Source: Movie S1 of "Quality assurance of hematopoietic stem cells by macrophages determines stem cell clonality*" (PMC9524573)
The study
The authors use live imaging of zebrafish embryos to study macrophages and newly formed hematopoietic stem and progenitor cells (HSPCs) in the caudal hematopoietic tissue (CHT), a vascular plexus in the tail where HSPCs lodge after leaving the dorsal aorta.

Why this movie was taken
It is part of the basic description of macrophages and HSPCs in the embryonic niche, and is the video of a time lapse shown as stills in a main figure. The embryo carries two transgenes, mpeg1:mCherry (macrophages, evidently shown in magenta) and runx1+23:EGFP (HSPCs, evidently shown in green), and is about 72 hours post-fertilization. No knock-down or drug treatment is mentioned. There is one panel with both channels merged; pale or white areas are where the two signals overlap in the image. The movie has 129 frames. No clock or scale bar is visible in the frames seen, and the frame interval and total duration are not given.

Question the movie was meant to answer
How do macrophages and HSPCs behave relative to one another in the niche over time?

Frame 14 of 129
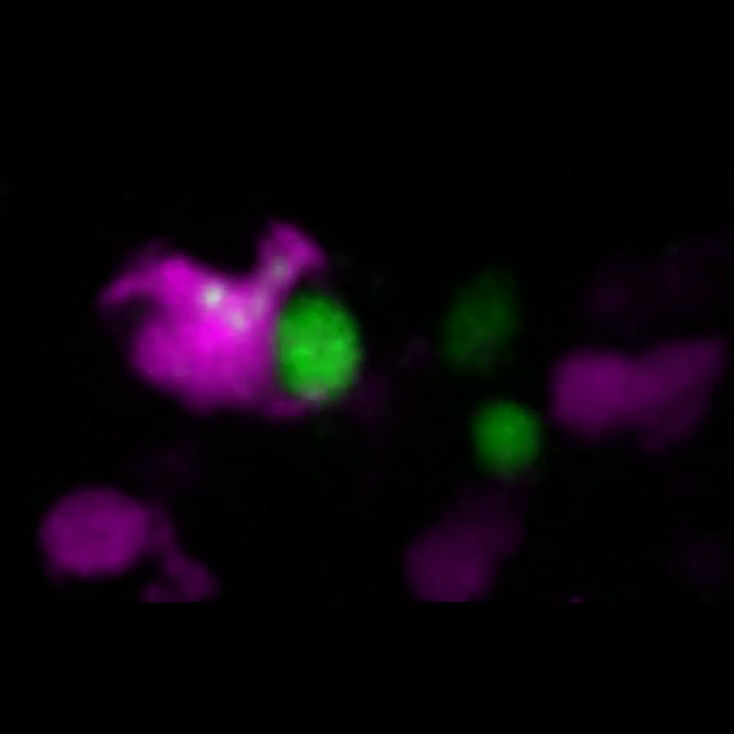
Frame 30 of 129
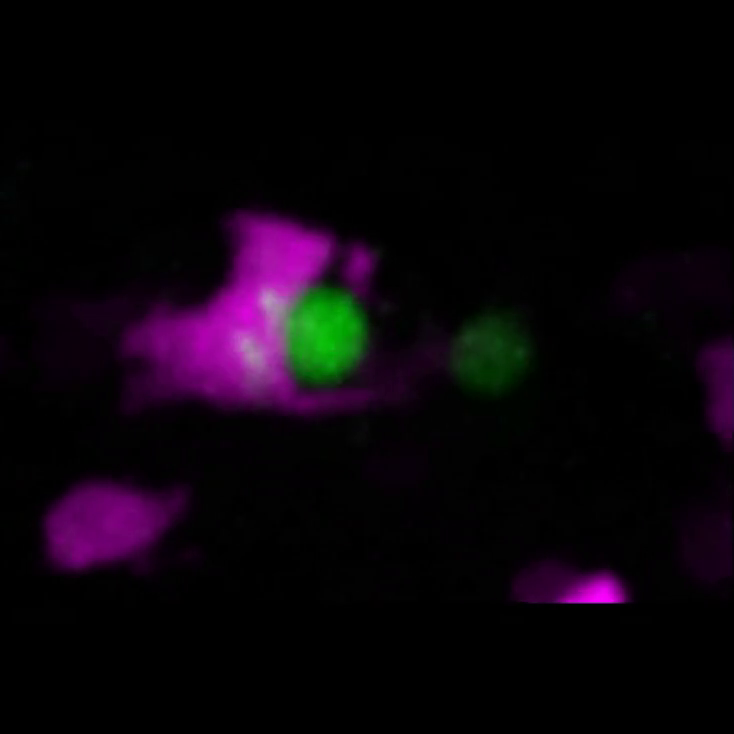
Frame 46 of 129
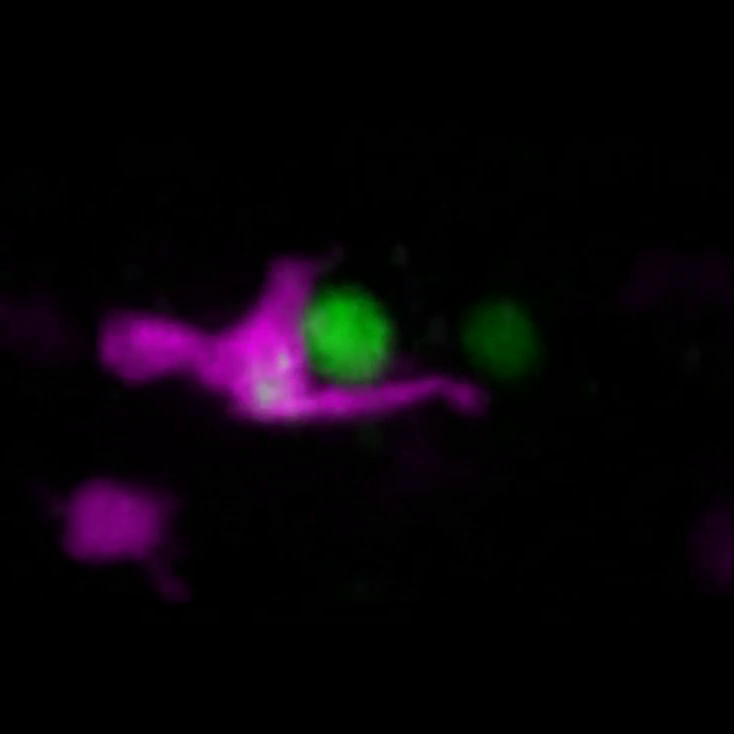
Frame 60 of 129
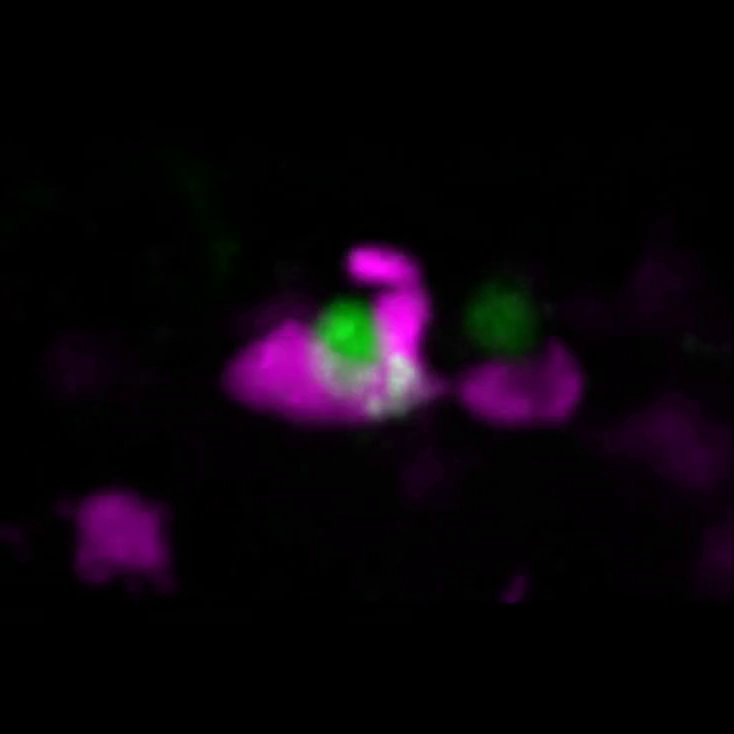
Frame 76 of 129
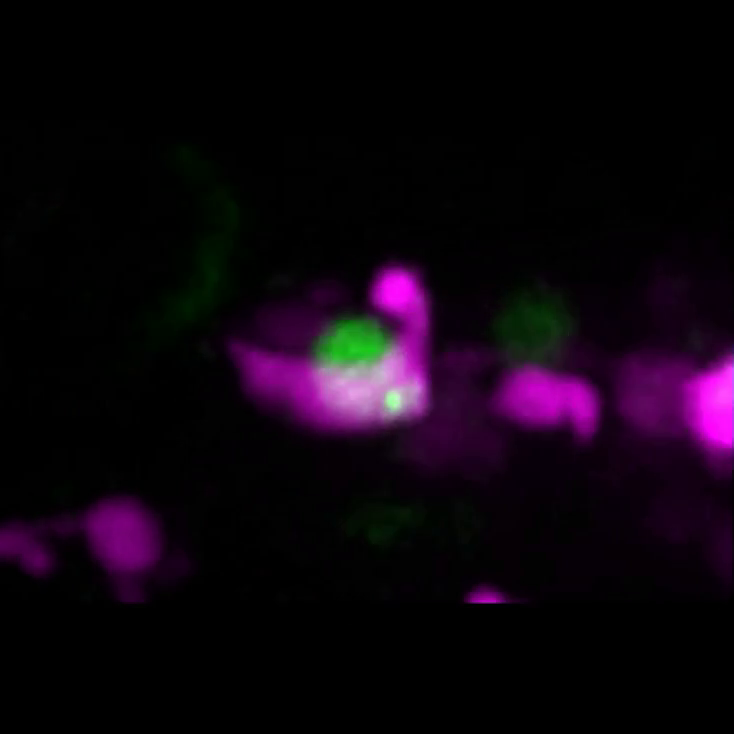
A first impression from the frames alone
The macrophage circles its HSPC in one direction, carrying its cargo through nearly a full turn. Seen: the macrophage's bulk lies on one flank of the HSPC (frames 8-41), then beneath it (48-55), beneath and up the opposite flank (60-92), over the top (103-110). From frame 114 new overlap spreads over the original flank. The EGFP-positive spots follow the same sequence: upper near flank (14-19), low near flank (37-46), beneath (52-55), opposite lower side (63-77), up the arm (92-98), top (103-110), and the original upper flank (121-129). The HSPC shifts only about half its diameter after frame 46. The notes describe each wrap separately but not this consistent order. Inference: the macrophage may survey the whole HSPC surface in sequence, or the HSPC may be anchored in a pocket whose walls guide it around. With one pair, the shared direction may be chance.

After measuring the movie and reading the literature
Macrophage crawls almost once around a stem cell
In one zebrafish embryo, one macrophage carrying swallowed green material worked its way about seven-eighths of a turn around one blood stem cell, in three or four bursts that went the same way after a short start the other way, and a single pair cannot show that the direction is more than chance.

First, what is missing. This is one macrophage and one blood stem cell (1 of 1 resolvable pair). No repeat could be tested, as 0 of 2 other movies resolve it. There is no 3D path, vessel walls are unlabelled, and my test for spin of the stem cell failed its own control.

In that pair the macrophage, which has taken up green material, does not stay on one side. Tracked about the stem cell's centre, its cargo starts at the upper left, slides down the left side, passes beneath, climbs the right side and ends above: 312-314° from frame 8 to 127, with at most 16-24° of backtracking over five threshold settings. A synthetic cargo moved -297° was read as -298°. The band of macrophage touching the stem cell advanced about 291°. The first reader's observation is real from frame 8.

It is less tidy than 'one direction' suggests. Four of five net moves go one way; the first, at frames 3-8, goes about 50° the other way in the cargo, and the contact band also ran backward then. The contact band slipped back 46° during frames 61-89, a third of the five-frame steps are not forward (17 of 24 cargo and 16 of 24 contact steps are), and the two measures agree only moderately (r=0.54). The forward moves come in bursts, 83° at frames 54-60 and 120° at 88-103. In each, an arm had already reached ahead and body and cargo flowed into it. Much of the cell lies in front of or behind the stem cell at frames 50-104, so the path is a projection.

The cause is untested. The paper already says that macrophages scan stem cell surfaces and that this one crawls over its partner; four stills in Fig. 1A print its positions. Direction, angle and a full circuit are not in the text and figures I examined (Fig. 1, Supp Fig 1, main text, Supplement passages). The simplest account is normal migratory persistence on a small closed surface, about 65%. Chance is not excluded: sign-flipped blocks of 5, 10 and 20 frames give p of 0.001, 0.005 and 0.06 for cargo and 0.04, 0.05 and 0.09 for the contact band, and 4 of 5 moves agreeing is 0.375. A survey rule (10%) is not needed, since contact already spans more than 200° while the cell pauses.

The nearest opened paper is the source. Three others, read by keyword, and the searches gave no one-way circuit of a stem cell. What is new is only a measured angle and order for one pair.

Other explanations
(1) Systematic survey of the whole HSPC surface. For: about 313° with 16-24° drawback. Against: 1 pair, 4 of 5 moves, reverse start, long halt f60-88 with the contact arc drawing back 46°, and contact already about 210-250° wide at f57-100, so no circuit is needed to touch most of the outline. 10%.
(2) A pocket or vessel wall guides the macrophage round an anchored HSPC. For: HSPC stays within about one diameter; the macrophage is long and flat at f40-56. Against: walls are unlabelled, so untested. 15%.
(3) The HSPC spins or the pair rolls together. Texture tracking gave 0°, +46° and -116° in three windows, but imposed rotations of 156° and 64° were read as 66° and -90°, so spin is unmeasured. Rigid rolling does not fit, since body and cargo flow through an arm already in place. 6%.
(4) Projection or tracking artefact. Against: stable over thresholds, synthetic control recovered, visible by eye in green. For: front and back of the HSPC cannot be told apart, and the arc and cargo agree only moderately. 4%.

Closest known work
Nearest, opened: PMC9524573 (source). Same pair; reports surface scanning, crawling and uptake. Left as new: only the measured angle, its burst-like order and the mostly one-way sense in this 1 pair.
PMC3022012 (opened, keyword passages): macrophage trogocytosis of antibody-coated B cells in vitro; discusses circumferential pseudopod extension. Differs: no crawl round the target in the passages returned.
PMC2707003 (opened, keyword passages): NK cells keep an asymmetric migratory 'kinapse'. Same: moving while in contact. Differs: NK cells; no circuit of a target in passages returned.
PMC13253326 (opened, keyword passages): macrophages sample living cells; no circling in passages returned.
PMC11063059 (abstract only): embryo macrophages phagocytose grafted human HSCs; no direction mentioned.
Usher-cell work on VCAM-1+ macrophages is recalled and was not found by the search: a lead only.

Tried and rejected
HSPC spin by polar texture correlation: failed its imposed-rotation control, no conclusion. Macrophage centroid angle: ill-defined at about f64-93 and partly opposed to the cargo at f81-92; contact arc used in its place. Splice at f83-84: rejected for this pair. Repeat in S2 and S3: cannot be resolved. Even-clock calibration from Fig. 1A: first still does not fit, so times are approximate. A cargo-tracking rerun in a check returned no numbers and was repeated as a check. Drift check on neighbouring cells used fixed boxes and is only rough.

